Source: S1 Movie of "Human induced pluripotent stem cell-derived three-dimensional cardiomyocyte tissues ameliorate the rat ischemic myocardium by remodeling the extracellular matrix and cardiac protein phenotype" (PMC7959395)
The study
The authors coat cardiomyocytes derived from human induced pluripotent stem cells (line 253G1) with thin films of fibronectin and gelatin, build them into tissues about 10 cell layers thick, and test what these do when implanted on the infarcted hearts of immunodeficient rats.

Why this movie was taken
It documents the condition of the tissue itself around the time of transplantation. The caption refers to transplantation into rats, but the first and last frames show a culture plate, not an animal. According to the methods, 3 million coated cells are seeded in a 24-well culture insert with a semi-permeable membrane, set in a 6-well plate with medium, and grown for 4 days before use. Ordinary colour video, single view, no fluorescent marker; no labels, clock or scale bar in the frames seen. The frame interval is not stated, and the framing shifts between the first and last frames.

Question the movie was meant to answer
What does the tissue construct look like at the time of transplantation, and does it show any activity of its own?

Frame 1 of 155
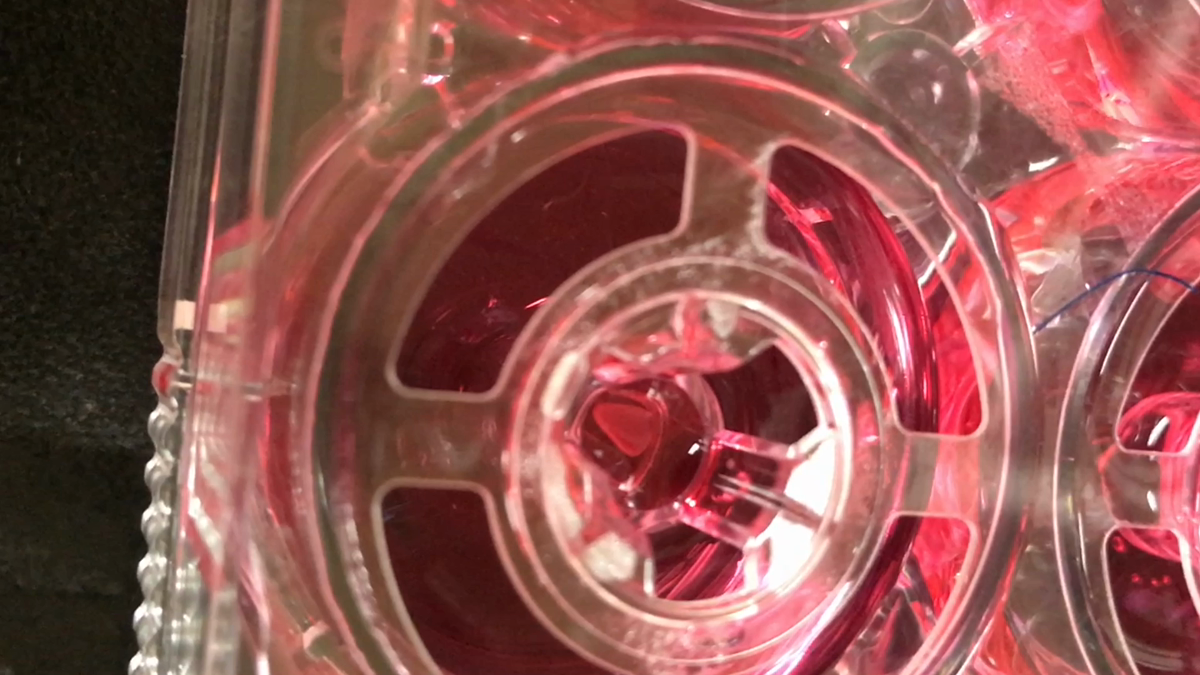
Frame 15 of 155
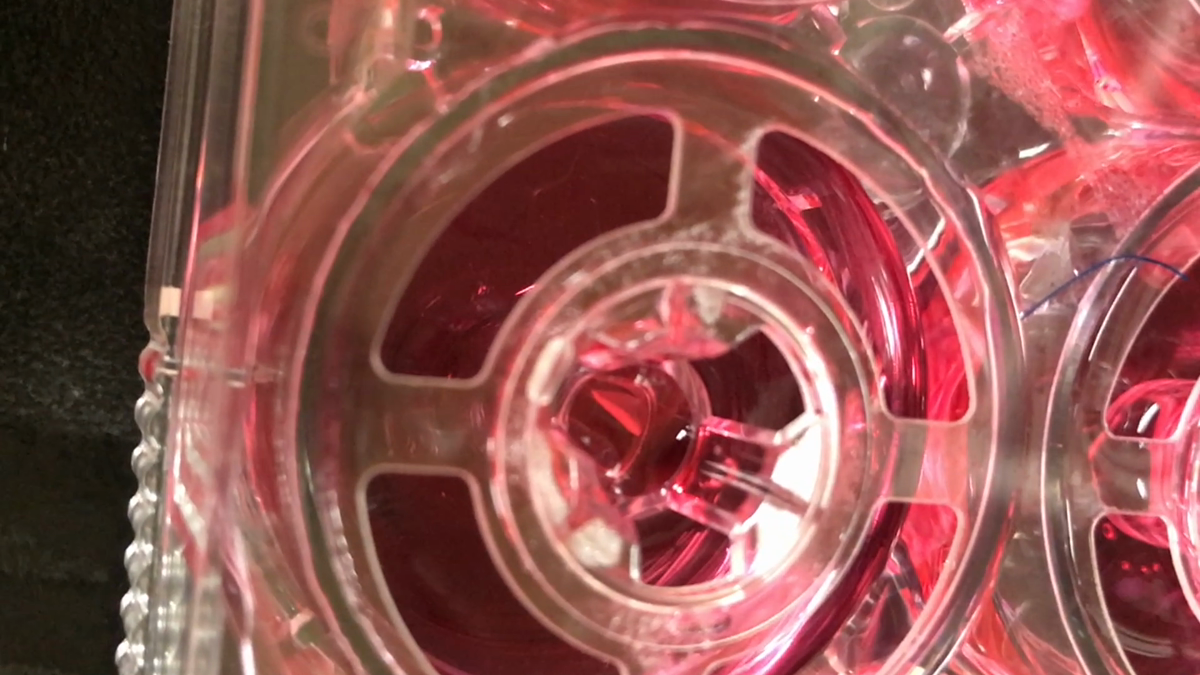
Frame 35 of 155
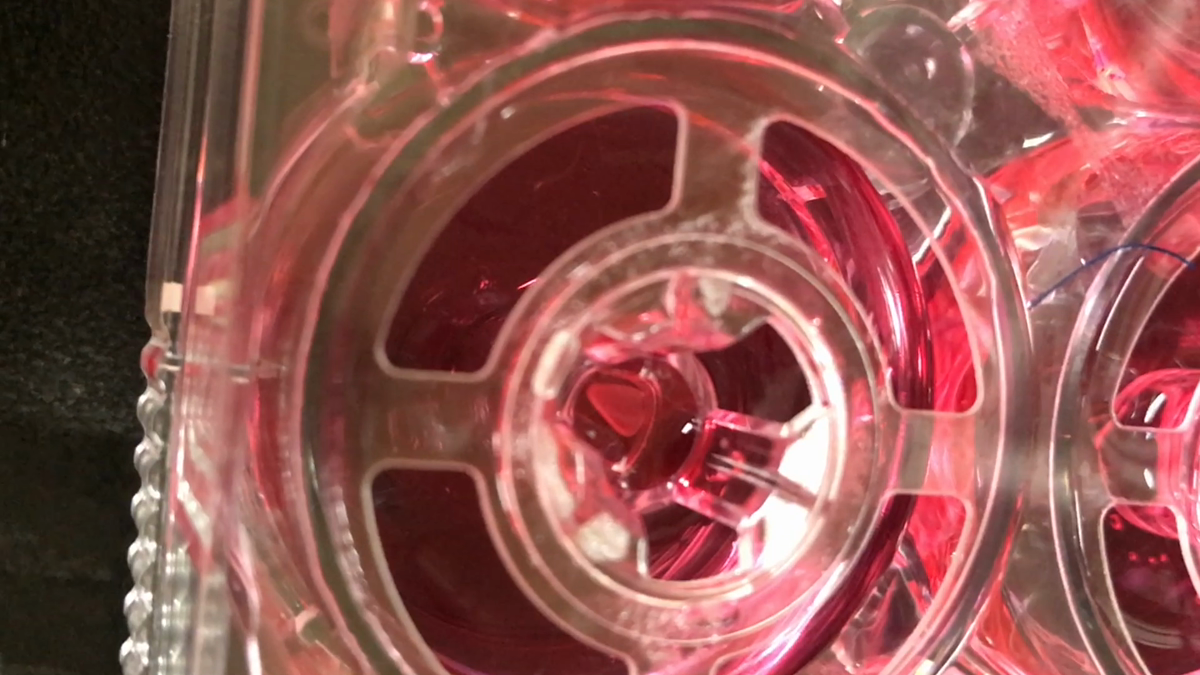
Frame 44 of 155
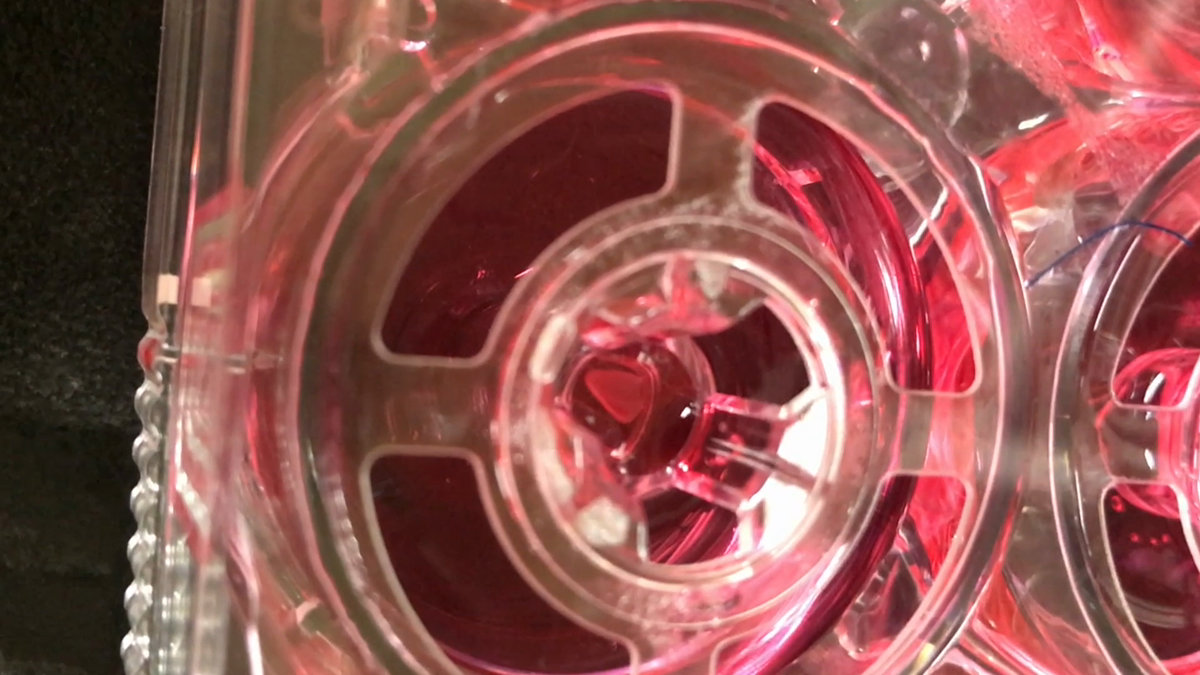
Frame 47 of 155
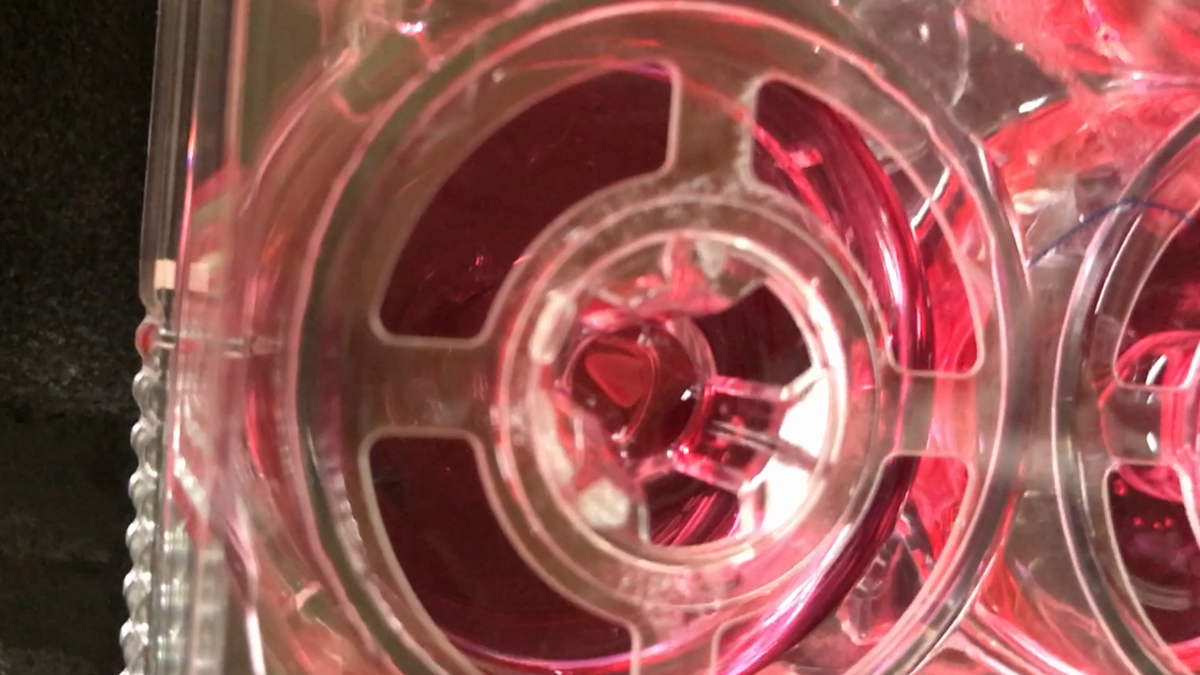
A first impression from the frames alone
Two nearly identical self-starting deformation cycles, probably spontaneous beats of the whole slab. Seen: the reflection over the tissue narrows from a broad triangle to a bright streak by about frame 9, then reopens by about frames 30-35. It does the same from frame 121, reaching its limit near frame 128 and almost reopening by frame 154. Direction, size and time course match at a shift of about 119 frames, while the insert and the neighbouring well change only with the camera. Known: iPSC-derived cardiomyocytes can depolarise without pacing and spread the action potential through gap junctions. Inferred: enough cells are alive, excitable and coupled to tilt or curve the surface together. The construct's own outline is not resolved, so the evidence is indirect.

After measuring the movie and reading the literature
Lab-grown heart tissue beats twice on camera
The shine on one lab-grown heart tissue narrows and reopens twice in almost the same way, unlike its surroundings, which fits two of the heartbeats the authors say they filmed, though it does not show that the whole tissue beats.

What cannot be tested comes first: there is no cell-free or blebbistatin-treated insert, no calcium signal, no second movie and no frame rate. The pixels show a movement; its cause is inferred, with the authors' statement as support.

The movement is real. On video stabilised to the insert, the edge of the reflection over the central disc moves in two cycles out of two seen, by 19 and 18 px against a resting scatter of 0.29 px. It rises in about 5 frames, pauses, and returns more slowly; width at half-height is 18.0 and 18.5 frames. The waveforms correlate at 0.994 at a lag of 119-120 frames. Frames 67-119 hold no smaller beat.

Camera motion is not the cause, though it is not absent. During cycle 1 the camera moves 14 px sideways and edge velocity correlates with it (r = -0.54); insert patches also change above rest then. Cycle 2 is the clean case: the same waveform with 1-3 px of camera motion. An 11.5 px camera move at rest shifts the edge by 0.3 px.

I added the missing control. In cycle 2 the pattern over the reflection changes from 2.3 to 18.4 and falls to 4.7; the right part of the disc goes from 2.7 to 4.9 and back to 2.9. Three patches in the neighbouring well and two in the outside medium show no rise and fall: they drift and stay, or barely change. The frames are not copied.

A quick rise, slower relaxation and long rest resembles a cardiac contraction (established knowledge), and these tissues are made of cardiomyocytes that beat without pacing. The source says the tissue 'was beating at the time of transplantation (S1 Movie)' and repeats it to a reviewer. None of its six figures plots the tissue's beat.

Two parts of the first reading go too far. 'Whole slab' is not shown: the evidence is one strong reflection with weak shading beside it, and landmarks on the disc shift less than 1 px. Spread through gap junctions is untested, and the source reports poor connexin43 in this tissue before implantation (Fig 6F-1). The nearest related tissue contracted in a coordinated way with little Cx43 and no gap junctions seen by electron microscopy.

Verdict: two cycles, very probably beats, already the published purpose of the movie. New is only the measured waveform. Interest is low.

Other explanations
1) Camera shift or parallax (about 1%): fits part of cycle 1 (r = -0.54, 13.9 px in x), but cycle 2 has the same shape with 1-3 px of camera motion, and an 11.5 px move at rest gives 0.3 px. 2) Vibration, airflow or sloshing (about 2%): neighbouring well and outside medium show no rise and fall, and the waveform does not ring; a disturbance confined to this insert is not excluded without a cell-free control. 3) Moving lamp, or an operator's reflection seen only in this surface (about 3%): neighbouring highlights do not follow, but a reflection caught by this one surface is not strictly excluded; two matching asymmetric waveforms make it unlikely. 4) Copied footage: excluded. 5) Contraction of only part of the tissue, tilting the liquid or tissue surface: a variant of the leading explanation, not excluded.

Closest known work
Nearest: PMC7959395, the source (passages, six figures and letter opened): reports the same beating in the same movie; lacks interval and waveform. PMC5651879 (opened, passages): same fibronectin-gelatin method, about 10 layers, 4 days, with fibroblasts and endothelial cells added; coordinated contraction despite little Cx43 and no gap junctions by TEM. PMC7098983 (opened, passages): layer-by-layer 3D cardiac tissue with motion vectors, contraction velocity and intervals. PMC5965888 (opened, passages): hiPSC cardiac sheets beating synchronously and periodically, with force. PMC12477673 (abstract only): small engineered tissues beating at 0.34 Hz. Left as new: only the waveform read from a reflection, for 2 cycles.

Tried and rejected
Phase correlation on large regions failed for the plate edge; replaced by template tracking. Colour-mask area was noisy and took in neighbouring ridges, though it dipped in both windows; replaced by the edge kymograph. Tested and rejected: camera coupling as the cause (present in cycle 1 only), a matching cycle in the neighbouring well or outside medium (none), smaller beats (none), copied frames (none). No metadata for frame rate. Searches for reflection-based beat readouts found no close match. 'Whole slab' and gap-junction coupling dropped as unsupported.

